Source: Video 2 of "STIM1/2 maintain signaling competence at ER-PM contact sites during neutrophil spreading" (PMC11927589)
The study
The authors put a genetically encoded calcium reporter, Salsa6f, into mouse myeloid cells, and study calcium signals, actin and shape as neutrophils settle and spread on a surface, with and without the ER proteins Stim1 and Stim2.

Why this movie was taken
It is part of the basic description of the reporter in cells that have Stim1/2. It shows one bone-marrow neutrophil (Cebpa-cre/+;Salsa6f-LSL mouse) on weakly adhesive poly-L-lysine. TIRF at 100× lights only a thin layer next to the coverslip. Salsa6f joins GCaMP6f (brighter when calcium rises) to a calcium-insensitive tdTomato; the caption describes the GCaMP6f signal, apparently shown here in a black-to-orange colour scale. Single panel. The printed clock runs from 00.000 to 29.220, presumably seconds, or about 60 ms per frame over 488 frames; the caption instead says 300 ms. Scale bar length not given.

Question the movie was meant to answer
How does calcium near the adherent membrane behave over time and across the cell?

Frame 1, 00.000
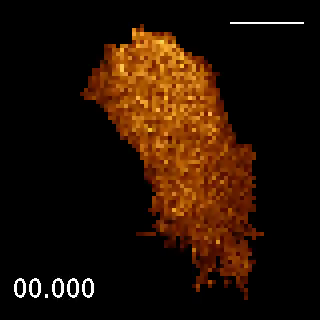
This neutrophil is resting on poly-L-lysine, a charged coating that holds the cell without offering a specific integrin ligand. GCaMP6f reports free calcium in the thin layer of cytosol just above the adherent membrane. In neutrophils generally, surface receptors drive phospholipase C to make IP3, which releases calcium from the ER; Stim1 and Stim2 sense the emptied store and open Orai channels at ER–plasma membrane junctions, while pumps clear the calcium again (PMC4824159). Such signals help tune actin, adhesion and spreading. This cell retains Stim1/2, so the movie asks whether calcium beneath the membrane is steady or arrives in local, brief bursts.

At the start the cell is already attached and elongated, with a broad end and a narrower, ragged end. GCaMP6f is roughly twice as strong through the broad end as in the narrow end on this display scale, with mid-cell in between and dim side margins. That gradient may mean calcium is already raised in the broad end, but closer contact or thicker cytosol would also brighten TIRF, and no tdTomato ratio is shown to separate them. No discrete hotspot stands out; the fine speckle is most likely photon noise. The ragged outline looks thresholded, so it says little about contact, and which end leads, if the cell is crawling, cannot yet be told.

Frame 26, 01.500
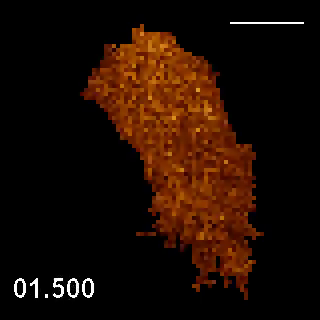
Calcium beneath the membrane is probably falling from an elevated start, with one further surge on the way. GCaMP6f in the broad end dips by about 0.25 s, climbs back by 0.4–0.5 s and then falls, while the lower mid-cell peaks later, at about 0.6–0.9 s, before it falls too. By 1.5 s the excess of the broad end over the narrow end has shrunk by about 40%, so the lengthwise gradient is shallower but still present. The narrow end stays flat. Bleaching should dim every region in proportion, so it does not easily explain this; a change in membrane–glass distance at the broad end could.

If it is calcium, the cell was probably already in the middle of an elevation when recording began, and clearance by the plasma-membrane pump and SERCA now outpaces entry and ER release. The late mid-cell gain would fit calcium diffusing from the broad end or being relayed by IP3 receptors. No small bright patch persists, so no point of origin is evident.

The outline does not change at all, as a fixed analysis mask would not, so it cannot show whether the cell is spreading.

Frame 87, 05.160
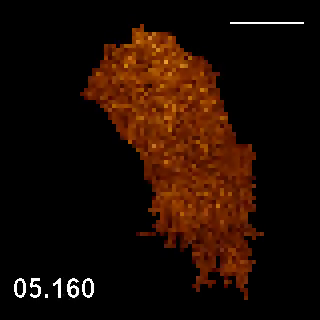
The neutrophil clears most of its opening calcium elevation and then begins a small, lasting lift. GCaMP6f in the broad end keeps falling until about 3 s and then levels off, with mid-cell following the same course, while the narrow end is unchanged. Pumping and buffering therefore probably took roughly two more seconds to bring calcium near rest. A slight lengthwise gradient remains throughout.

By 5.04–5.16 s GCaMP6f rises a little through the broad end and mid-cell, by very roughly an eighth of the opening excess. The lift is close to the flicker of any single frame but holds over several, and the narrow end does not share it, so neither bleaching nor brighter illumination explains it; a small change in membrane–glass distance could. If it is calcium, release or entry has edged ahead of pumping, and GCaMP6f alone cannot tell ER release from Orai entry. No bright patch lasts, so no clear local burst is seen.

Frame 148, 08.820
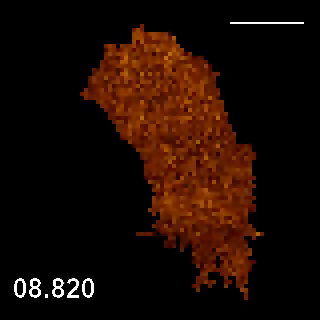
The neutrophil fires a calcium transient whose whole course is recorded, about as large as the elevation at the start of the movie. GCaMP6f keeps the faint lift of 5.16 s until about 6.0 s, then climbs through the broad end and mid-cell together, reaching half its rise at nearly the same time along the body (about 6.2–6.35 s). The tip peaks last, near 6.9 s. By 7.62 s about two thirds of the rise is gone, and by about 8.4 s the cell is near baseline. The lingering lift may therefore have been a lead-in, though it could be unrelated.

The narrow end does not respond, which argues against a change in illumination. Membrane movement toward the glass remains possible without tdTomato. If this is calcium, a brief burst of IP3-driven ER release, Orai entry or both probably outran the pumps. The nearly simultaneous rise would suit several sites opening together, and no single origin stands out. GCaMP6f unbinding also shapes the decay, so the calcium pulse itself may be shorter than the roughly 2 s seen.

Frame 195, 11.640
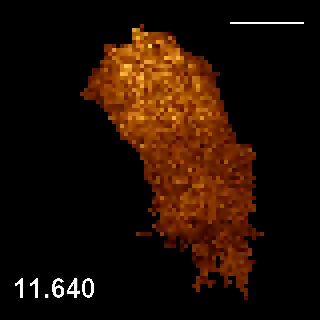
The neutrophil fires a second transient, and this one begins at a small site on the concave side of the broad end, just behind the tip. GCaMP6f stays near its lowest level until about 11.1 s and lifts only faintly by 11.3 s. The concave site and the neighbouring tip then break out at 11.34–11.40 s, and at 11.58 s the rise at the site is still more than twice that on the opposite side of the broad end. By 11.64 s the signal covers the broad end and fades toward mid-cell, while the narrow end does not change.

Such a focus would fit a cluster of IP3 receptors, or channels at ER–plasma membrane junctions, opening first and recruiting neighbours. In other cells, clustered IP3 receptors give local puffs that appear as global signals begin to rise (PMC7253181). Calcium diffuses micrometres in this time, so the focus soon blurs. Refilling of the ER or recovery of IP3 receptors could set the quiet gap of more than two seconds, but two recorded onsets do not establish a rhythm. Quick membrane movement toward the glass at that spot is not excluded.

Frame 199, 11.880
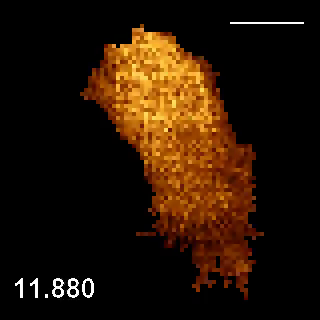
The second transient is still building, so calcium is probably still entering this thin layer of cytosol faster than pumps and buffers remove it. GCaMP6f climbs steadily through the broad end over about 240 ms, and the rise extends into mid-cell, more along the concave flank than the other. The ragged narrow end does not rise, which again argues against an illumination change.

The mid-cell gain is weaker, trails the broad end by about 0.2 s and has no sharp front, which fits calcium spreading by diffusion while being buffered and cleared. A regenerative wave, with calcium sensitising neighbouring IP3 receptors, is possible but would be expected to keep its strength as it advanced, unless mid-cell has fewer receptors. Because GCaMP6f lags the calcium it binds, the channels may already be closing while the reporter still rises.

The starting site on the concave side stops standing out as the rest of the broad end catches up. The extreme side margins stay dim, perhaps because cytosol or ER is sparse there, or contact is looser.

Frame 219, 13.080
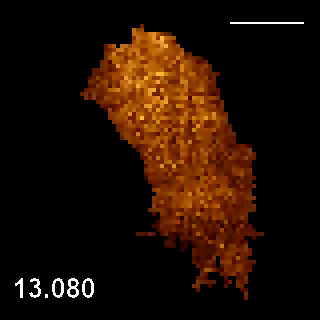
The second transient peaks and then declines, so calcium supply has probably dropped below the pumps' clearing rate. GCaMP6f in the broad end holds a short plateau from about 11.95 to 12.3 s; the lower mid-cell peaks near 12.2 s, at roughly half the tip's rise on this display scale. Broad end and mid-cell then fall at nearly the same pace, each having lost about half its rise by 13.0–13.1 s, so the broad end is still clearly elevated.

A rise that weakens and arrives later along the body fits diffusion from the broad end, though a relay through fewer IP3 receptors in mid-cell would look similar. The narrow end and adjacent flank stay dim, perhaps because they have less ER, fewer channels or looser contact.

The matching fall in both regions suggests that supply stops together and that plasma-membrane pumps and SERCA work along the whole body. The half-fall takes about 0.9 s, longer than the roughly 0.3 s or less that GCaMP6f needs to lose its signal in the test tube (PMC5138832). Free calcium itself therefore probably declines over hundreds of milliseconds.

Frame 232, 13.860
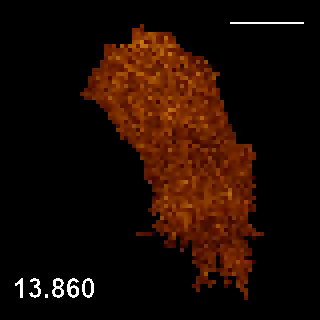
The neutrophil clears most of the remaining half of its second calcium transient, with pumping, buffering and diffusion probably outweighing any release or entry that continues. GCaMP6f fades through the broad end and mid-cell together, with no rebound and no retreating front, and by 13.86 s only about a tenth of the rise is left, with a slight excess toward the broad tip. The ragged narrow end does not fall with them, so bleaching or dimmer illumination does not explain the loss.

From the peak near 12.1 s, the decline to a tenth takes about 1.7 s, several times longer than GCaMP6f unbinding alone should need. Calcium itself therefore probably lingered, through slow clearance, release from buffers or a few channels still open. Measured between tenths of the peak, this transient lasts about 2.5 s, much like the one before it, and no sustained plateau, as continued Orai entry might produce, is evident.

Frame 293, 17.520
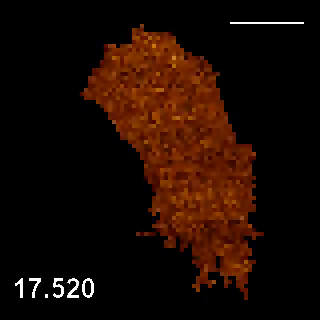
The neutrophil clears the last of the second transient and then stays near its resting calcium level, with leak and any entry probably balanced by plasma-membrane pumps and SERCA. GCaMP6f at the broad end loses its remaining small excess by about 15 s. A slight lift there at 16.3–16.9 s is within the flicker of single frames, and by 17.52 s the footprint is again nearly even. Resting levels here match those before the second transient, so bleaching is negligible.

The two recorded onsets came roughly 5 s apart, so a regular clock would have started another by about 17 s. None is evident, which weakens a strict rhythm and suits chance triggering or variable recovery of IP3 receptors and ER stores. Quiet does not mean that Stim–Orai entry is off: a small, steady influx matched by pumping would look the same.

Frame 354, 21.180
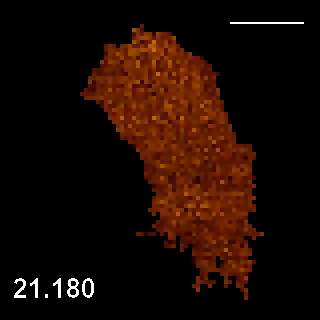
The neutrophil makes a small, aborted calcium rise at the broad end and then returns near its resting level. GCaMP6f lifts there from about 18.2 s, is highest at 18.4–18.9 s near the tip and toward its concave side, and eases back through 20.5 s to near its earlier level by 21.18 s. Mid-cell hardly takes part and the narrow end does not change. The rise is only about a quarter of the first recorded transient and an eighth of the second, but it lasts about a second and stands well clear of the flicker once those frames are averaged.

If it is calcium, a few IP3 receptors or Orai channels probably opened without recruiting enough neighbours to spread the signal, before buffers and pumps absorbed it. A slight shift of the membrane toward the glass would look similar. The quiet since the last full transient now exceeds the roughly 5 s between the first two onsets, which further weakens a regular rhythm. Incomplete store refilling or weak receptor drive could explain the longer gap, but GCaMP6f cannot distinguish them.

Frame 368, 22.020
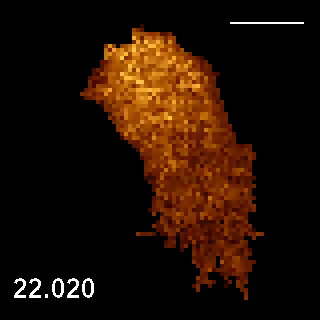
The neutrophil fires a third full calcium transient, and again it starts on the concave side of the broad end just behind the tip. GCaMP6f lifts faintly in the broad end from about 21.5 s. At 21.66 s the concave site jumps, to about three times the rise on the opposite side, then sags until about 21.84 s before the whole broad end climbs steeply through 22.02 s and the signal reaches toward mid-cell along the concave flank. The narrow end stays dim, so brighter illumination is unlikely, though local membrane movement toward the glass is not excluded.

A local burst that falters and is then followed by a broad rise would fit a small cluster of channels firing first and neighbouring IP3 receptors, sensitised by that calcium, taking over. GCaMP6f's cooperative calcium binding would also steepen the later rise. In other cells, IP3-receptor release sites stay in place for many minutes (PMC5702060), and the second transient began at much the same place, so a fixed release site is plausible.

The gap since the second onset is about 10 s, roughly twice the first, so triggering looks irregular.

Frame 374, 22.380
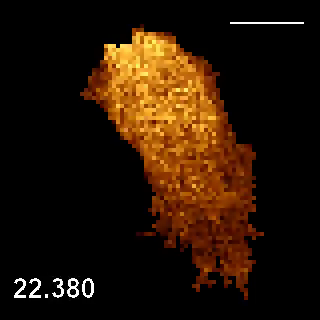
The neutrophil is still building its third transient, so calcium is probably entering the cytosol near the membrane faster than it is removed. GCaMP6f climbs fairly steadily through the broad end over 360 ms and is strongest near the tip by 22.38 s. Mid-cell follows more weakly, first toward the concave flank and then across most of the width.

Because the tip keeps rising while the signal extends without a sharp front, diffusion from a source that is still active fits well. Relay by calcium-sensitised IP3 receptors remains possible, and GCaMP6f's binding delay blurs the difference.

A small cluster inside the concave side of the broad end brightens several times from 22.14 s. It could mark grouped channels, but it is hardly above the speckle. The narrow end, the adjacent flank and the extreme side margins stay dim, as in the second transient, which suggests a lasting regional difference in channels, ER, cytosol or contact rather than chance.

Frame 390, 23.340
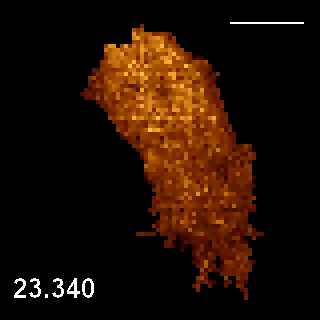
The neutrophil's third transient peaks and begins to clear, so removal by pumps and buffers has probably overtaken calcium supply. GCaMP6f at the broad tip flattens from around 22.4 s and peaks near 22.6 s, while the rest of the broad end and mid-cell keep gaining until about 22.7 s. It then fades along the whole body, and by 23.34 s broad end and mid-cell are each at roughly half of their peak rise. The narrow end shows no comparable rise or fall.

A tip that levels off while mid-cell still gains would suit calcium diffusing away from a weakening source. A relay by IP3 receptors is also possible, and GCaMP6f's lag could stretch the delay. The second transient likewise reached mid-cell late, so this sequence may reflect how the cell is organised.

Brighter patches now appear in different places from moment to moment. Once the broad end has filled with calcium a local source would be hidden, so this neither supports nor undoes the focal start seen at 21.66 s.

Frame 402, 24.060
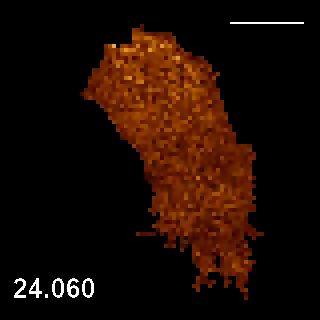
The neutrophil clears most of its third transient, with pumps, buffers and diffusion probably outweighing whatever release or entry remains. GCaMP6f falls fastest until about 23.6 s, then eases down more slowly within the flicker, and by 24.06 s only a slight excess remains toward the broad tip. Mid-cell settles a little before the broad end, while the ragged narrow end hardly changes, so dimmer illumination remains unlikely.

A fall that slows as it nears rest fits pumps working less as calcium drops, although GCaMP6f unbinding would give a similar shape. The excess at the tip could mean a few channels there close last, or simply that the tip normally sits slightly higher, as between earlier events.

From the peak at about 22.5 s, most of the decline takes roughly 1.5 s, much as in the second transient. Clearance therefore seems repeatable even though the intervals between events are not, which suggests that the irregularity lies in triggering.

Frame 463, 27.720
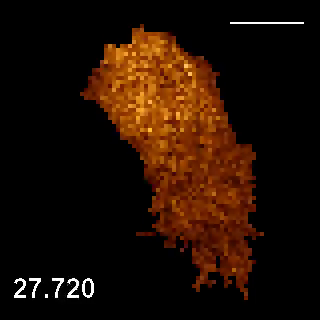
The neutrophil returns to its resting calcium level, makes a brief local burst, and then fires a fourth transient from the broad end. GCaMP6f at the tip loses its small excess by about 25.3 s, so that excess was mostly a tail of the third transient, and the cell then stays near baseline until 27.18 s. At 27.24 s a small site on the concave side of the broad end, behind the tip, brightens within one frame while the opposite side and mid-cell do not. It holds for two frames and fades by about 27.5 s, leaving only a faint lift. From 27.60 s the same side brightens again, now with the tip, and by 27.72 s the signal is high across the broad end and fades through mid-cell. The narrow end stays dim, arguing against brighter illumination.

The burst behaves like a calcium puff: in other cells, clustered IP3 receptors give events lasting tens to a few hundred milliseconds and confined to a few micrometres (PMC7253181). Orai channels at a junction or a local touch of membrane to glass could look similar. Its place, near the starting sites of the second and third transients, strengthens the case for a lasting release site. The faint lift it leaves may have helped trigger the main rise. Onsets are now separated by roughly 5, 10 and 6 s, which supports irregular triggering.

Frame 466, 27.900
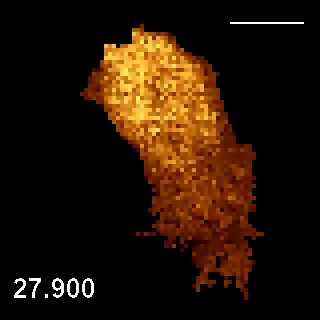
The neutrophil is steeply building its fourth transient, so calcium is probably still entering the cytosol beneath the broad end much faster than pumps and buffers remove it. GCaMP6f climbs in every step of these 180 ms. A patch behind the tip, inside the concave flank, leads and stays bright, while the signal strengthens toward the tip and across the width. Mid-cell gains less, and the narrow end does not rise.

Unlike the shifting speckle, this patch holds its place for several frames, and it lies close to the spot that flashed at 27.24 s. It could mark grouped IP3 receptors or ER–plasma membrane junctions, with calcium diffusing or being relayed outward. Closer contact there could also exaggerate it, though the nearly even resting signal makes a fixed difference in contact less likely. The patch is broad, and the tip brightened alongside it at 27.60 s, so more than one site may have opened.

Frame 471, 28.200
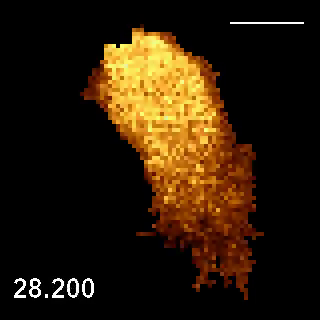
The neutrophil keeps building its fourth transient, so calcium supply beneath the broad end probably still exceeds removal, and the signal now reaches further down the body. GCaMP6f climbs across the broad end with only a brief waver near 28.08 s, becoming nearly uniform and strongest toward the tip by 28.20 s. Mid-cell gains clearly, more along its centre and concave flank than on the opposite side, and trails the broad end by about 0.1–0.2 s. The narrow end and extreme side margins do not rise.

The patch behind the tip stops standing out from about 27.96 s, as its surroundings catch up. That would suit a local source blurred by diffusion or by neighbouring channels opening, as in the second transient. Because the broad end still rises while mid-cell brightens without a sharp front, diffusion from an active source fits; IP3-receptor relay remains possible. GCaMP6f's lag means channel opening may already be slowing.

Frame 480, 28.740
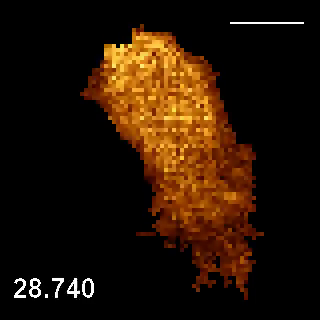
The neutrophil's fourth transient, the largest of the movie so far, passes its peak and begins to clear, so pumps, buffers and diffusion have probably overtaken calcium supply. GCaMP6f in the broad end is highest near 28.20 s, eases until about 28.44 s and then falls faster; by 28.74 s about 60% of the rise remains there, well above the narrow end. That end stays dim and even sits a few per cent below its resting level, so changing illumination is unlikely to explain the event; slight lifting of that end from the glass could explain the dip.

Mid-cell peaks within about 0.1 s of the broad end and then loses the same fraction of its rise, while the weakly raised zone nearest the narrow end roughly holds until about 28.7 s. The matched fall suggests that calcium is cleared along the whole body rather than mainly drained from the broad end into mid-cell, though some diffusion toward the narrow end is likely. No front travels down the body. The half-fall will again outlast GCaMP6f unbinding if it continues at this pace. The tip keeps a slight excess, but no fixed bright patch remains to mark a source.

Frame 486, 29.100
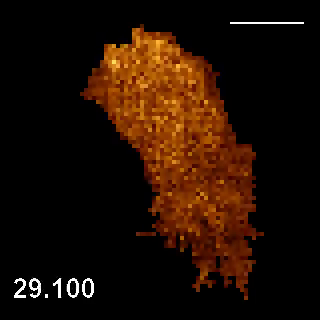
The neutrophil clears much of its fourth transient, with pumps, buffers and diffusion probably outweighing any remaining release or entry. GCaMP6f fades through the broad end over these 360 ms, in small uneven steps, and the adjoining mid-cell falls with it. The body nearest the narrow end changes little, and the narrow end stays dim without falling further, so neither bleaching nor weaker illumination explains the loss. By 29.10 s the lengthwise gradient is shallower, with an excess still toward the broad tip.

About 0.9 s after its peak, the signal has dropped to roughly 35–45% of its rise, much as the third transient had at that stage, supporting repeatable clearance, though GCaMP6f unbinding shapes part of it. The recording is about to end, so the final return to rest will probably be missed.

Across the movie, calcium near the adherent membrane appears as an elevation already under way at the start, then four brief, irregularly spaced transients, all strongest at the broad end. At least the second to fourth start on its concave side. Whether ER release or Orai entry supplies them remains unresolved.

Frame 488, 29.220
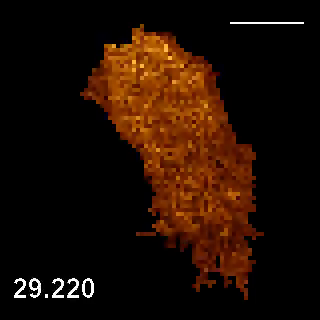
The neutrophil is still clearing its fourth transient as the recording ends, with pumps and buffers probably well ahead of any remaining release or entry. Over these 120 ms GCaMP6f at the broad end loses about a fifth to a quarter of what was left of its rise, and mid-cell falls with it. The tip keeps an excess and the narrow end stays dim. At about 1 s after its peak roughly a third of the rise remains, as in the third transient at that stage, but this movie cannot show whether the last part finishes on the same schedule.

The movie does show that calcium signalling beneath the membrane is intermittent and regional in this cell: the broad end is repeatedly excitable, mid-cell follows to varying degrees, and the narrow end takes no part. Whether Stim1/2 and Orai shape that pattern, by entry or by refilling the ER, needs the Stim-deficient cells or channel block, and the tdTomato ratio would help exclude membrane movement.

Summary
In neutrophils generally, receptor-driven IP3 releases ER calcium, Stim1/2 open Orai channels when stores empty, and pumps and buffers remove the calcium (PMC4824159). This neutrophil keeps Stim1/2, and GCaMP6f reports calcium just above its adherent membrane. The cell begins with calcium probably already raised, surges once more within the first second, and clears by about 3 s. It then fires four transients, all strongest at the broad end, peaking near 6.9, 12.1, 22.6 and 28.2 s; the first is about half the size of the next two on the display scale, and the fourth is the largest. A weak, aborted rise (18.2–19.2 s) and a brief local burst (27.24 s) also occur. The second to fourth start on the concave side of the broad end, build over roughly a second or less, extend into mid-cell, then fade as removal probably overtakes supply. The narrow end does not respond. The fourth transient is still clearing at 29.22 s. GCaMP6f cannot show whether ER release or Orai entry supplies the calcium, and the fixed outline cannot show spreading.

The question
Largely, for this cell. Near-membrane calcium is intermittent and regional: it rests low, then rises in brief, irregularly spaced transients that start in the broad end and involve mid-cell more weakly. Frames at 6.06–8.4, 11.34–13.86, 21.66–24.06 and 27.24–29.22 s show this; the longest stretch without a full transient is about 14–21.5 s. Local starts are resolved at 11.34–11.58, 21.66 and 27.24 s, but not for the first transient, and no sharp travelling front is seen. The narrow end's lack of any rise (it dips a few per cent) argues against lamp flicker, but without the tdTomato ratio, membrane movement toward or away from the glass remains possible. Absolute timing depends on the clock; at the caption's 300 ms per frame, every duration would be five times longer. One cell cannot show what is typical or test Stim1/2.

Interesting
1. Three transients and one aborted local burst begin near the same place, on the concave side of the broad end behind the tip. The cell may hold a lasting cluster of IP3 receptors or ER–plasma membrane junctions there; in other cells release sites stay put for minutes (PMC5702060). The recurrence is clear, the cause a guess. Imaging the tdTomato ratio with ER, Stim1 and polarity markers would test it.

2. Onsets are roughly 5, 10 and 6 s apart by the clock, yet the second to fourth transients lose half their rise in about 0.8–0.9 s. That is longer than GCaMP6f's own off-time (about 0.3 s at 20 °C and shorter when warm, PMC5138832), so it probably reflects calcium clearance. Triggering may be stochastic while clearance is stable. Confidence is low to moderate, with four events. Longer recordings, with IP3-receptor inhibition, Orai block or calcium removal, would test it.

3. Mid-cell rises 0.1–0.3 s after the broad end and more weakly (second to fourth transients), but both then fall at the same pace, and one flank stays dimmer. Calcium may diffuse from the broad end or be relayed through fewer IP3 receptors, then be cleared everywhere. Confidence in the lag is moderate, in the mechanism low. Localized IP3 uncaging, with and without a slow calcium buffer, could separate them.

